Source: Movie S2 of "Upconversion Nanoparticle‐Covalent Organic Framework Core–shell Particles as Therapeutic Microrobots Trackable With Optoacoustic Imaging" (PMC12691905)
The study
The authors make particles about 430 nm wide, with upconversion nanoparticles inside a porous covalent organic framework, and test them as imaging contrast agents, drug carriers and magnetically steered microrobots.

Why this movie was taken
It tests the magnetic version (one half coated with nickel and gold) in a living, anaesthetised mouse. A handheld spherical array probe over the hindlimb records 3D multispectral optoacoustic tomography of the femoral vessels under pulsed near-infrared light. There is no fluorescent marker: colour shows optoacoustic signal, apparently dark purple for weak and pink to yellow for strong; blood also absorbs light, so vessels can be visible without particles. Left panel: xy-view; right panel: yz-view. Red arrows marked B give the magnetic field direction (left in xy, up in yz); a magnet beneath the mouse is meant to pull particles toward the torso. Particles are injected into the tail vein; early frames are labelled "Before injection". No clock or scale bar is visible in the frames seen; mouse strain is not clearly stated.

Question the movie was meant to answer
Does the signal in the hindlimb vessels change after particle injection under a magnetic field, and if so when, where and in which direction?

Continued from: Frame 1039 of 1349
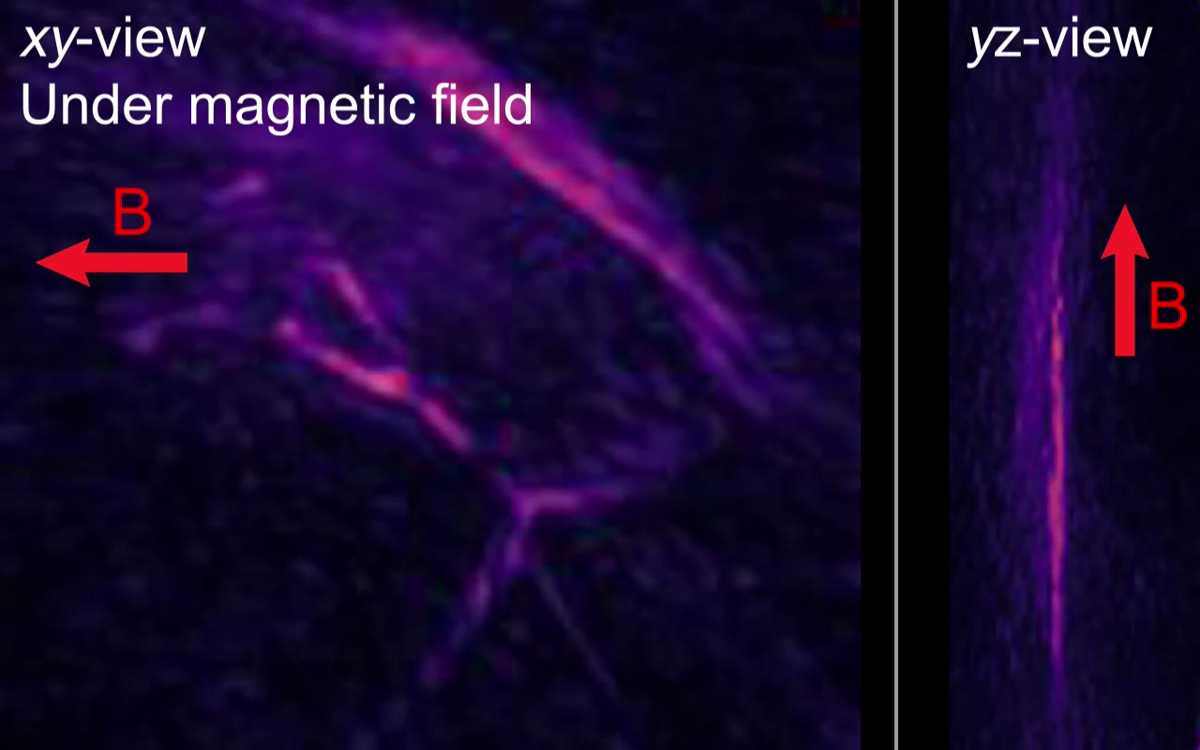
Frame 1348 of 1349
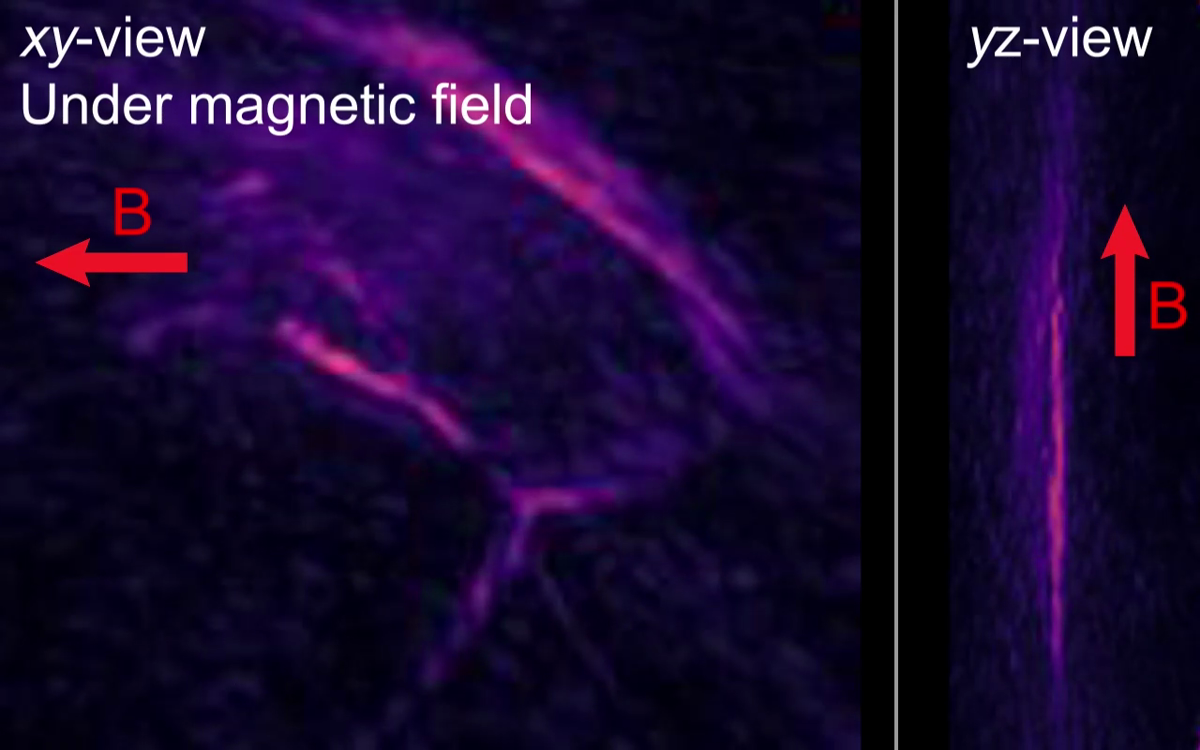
The bursts in the thin hindlimb branch weaken and thin out but do not stop: the branch still exceeds its pre-injection range in well over half of the frames late in the interval, and frame 1348 catches a moderate mid-branch signal. The side strand has fallen less and still flashes, for example at frame 1234. This decline would fit a bolus being diluted and cleared, though clearance itself is not seen.

With fewer spots overlapping, the torsoward order is clear again. At frame 1069 a strong spot lies in mid-branch; three frames later a spot sits near the torsoward end with another behind it. Across the interval, signal in one part of the branch tends to be followed by signal nearer the torso, at about the same speed as during injection. The side strand's flashes do not lead those in the branch, and its own fluctuations tend to run away from the junction, more weakly, which also argues against it as the entry route.

The femoral tract and fork show no further gain. The movie therefore supports particles streaming torsoward through small vessels after injection, without lasting build-up. Without a no-field comparison in this limb, it does not show that the magnet sets the direction.

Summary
Blood in the mouse hindlimb provides the baseline contrast: haemoglobin absorbs the pulses and emits ultrasound from the presumed femoral tract and its thinner branches. From frame 157 to about 580 these vessels are nearly steady, apart from brief limb shifts and a slow brightening of the fork that starts before the injection label (frame 553) and so is not caused by particles. From about frame 585 the thin branch begins to flicker, followed by the strand beyond its torsoward end from about 615 and the side strand from about 680. The bursts are strongest at about 740–1070, then weaken but persist above baseline to frame 1348. They move: spots in mid-branch tend to be followed by spots nearer the torso, crossing the branch in about ten frames. Discrete absorbers carried by flow, probably particles or clusters, would produce this, with the rise and decline resembling a diluted, dispersing bolus. Haemoglobin alone did not fluctuate this way before injection.

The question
Mostly answered, except for the cause. Signal changes after injection, from about frame 585, in the thin branch, its torsoward continuation and the side strand. The presumed femoral tract shows only a small gain, and the fork's gain began too early to count. Direction is resolved in the branch: movement is torsoward, seen in frame pairs such as 718–721, 757–760 and 1069–1072 and in the order of fluctuations during and after injection, at about the same speed early and late. Movement in the other two strands also tends torsoward but is less certain. Particles do not accumulate, and no spot stays put. Without a field-off or non-magnetic control in this limb, blood flowing that way explains the motion as well as magnetic pull does.

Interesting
1. The bursts run about half a vessel width to the side-strand side of the branch's baseline blood signal, and they nearly stop beyond the junction although the blood-filled branch continues toward the fork. The bright end point does not flicker either. Particles may therefore travel in a neighbouring vessel, such as an artery beside a vein, that surfaces near the junction. Confidence is moderate, since the offset is near the detail limit. Oxygenation maps and higher-resolution imaging could separate these.

2. The limb's vessels shift briefly seven times, near frames 172, 367, 523, 676, 832, 985 and 1162, before and after injection, and the femoral core brightens each time. Breathing movement is likely; I am moderately confident. It explains the femoral flicker, but not the bursts. Synchronised respiratory recording would test it.

3. Particles appear to move away from the junction along both the branch and the side strand. Flow that divides like this would be expected in an artery supplying tissue, whereas veins usually join on the way to the torso. Confidence is low, because the side-strand direction is weak and the two vessels may only overlap in projection. Tracking spots in three dimensions, with the field off and then reversed, would separate vessel anatomy from magnetic pull.

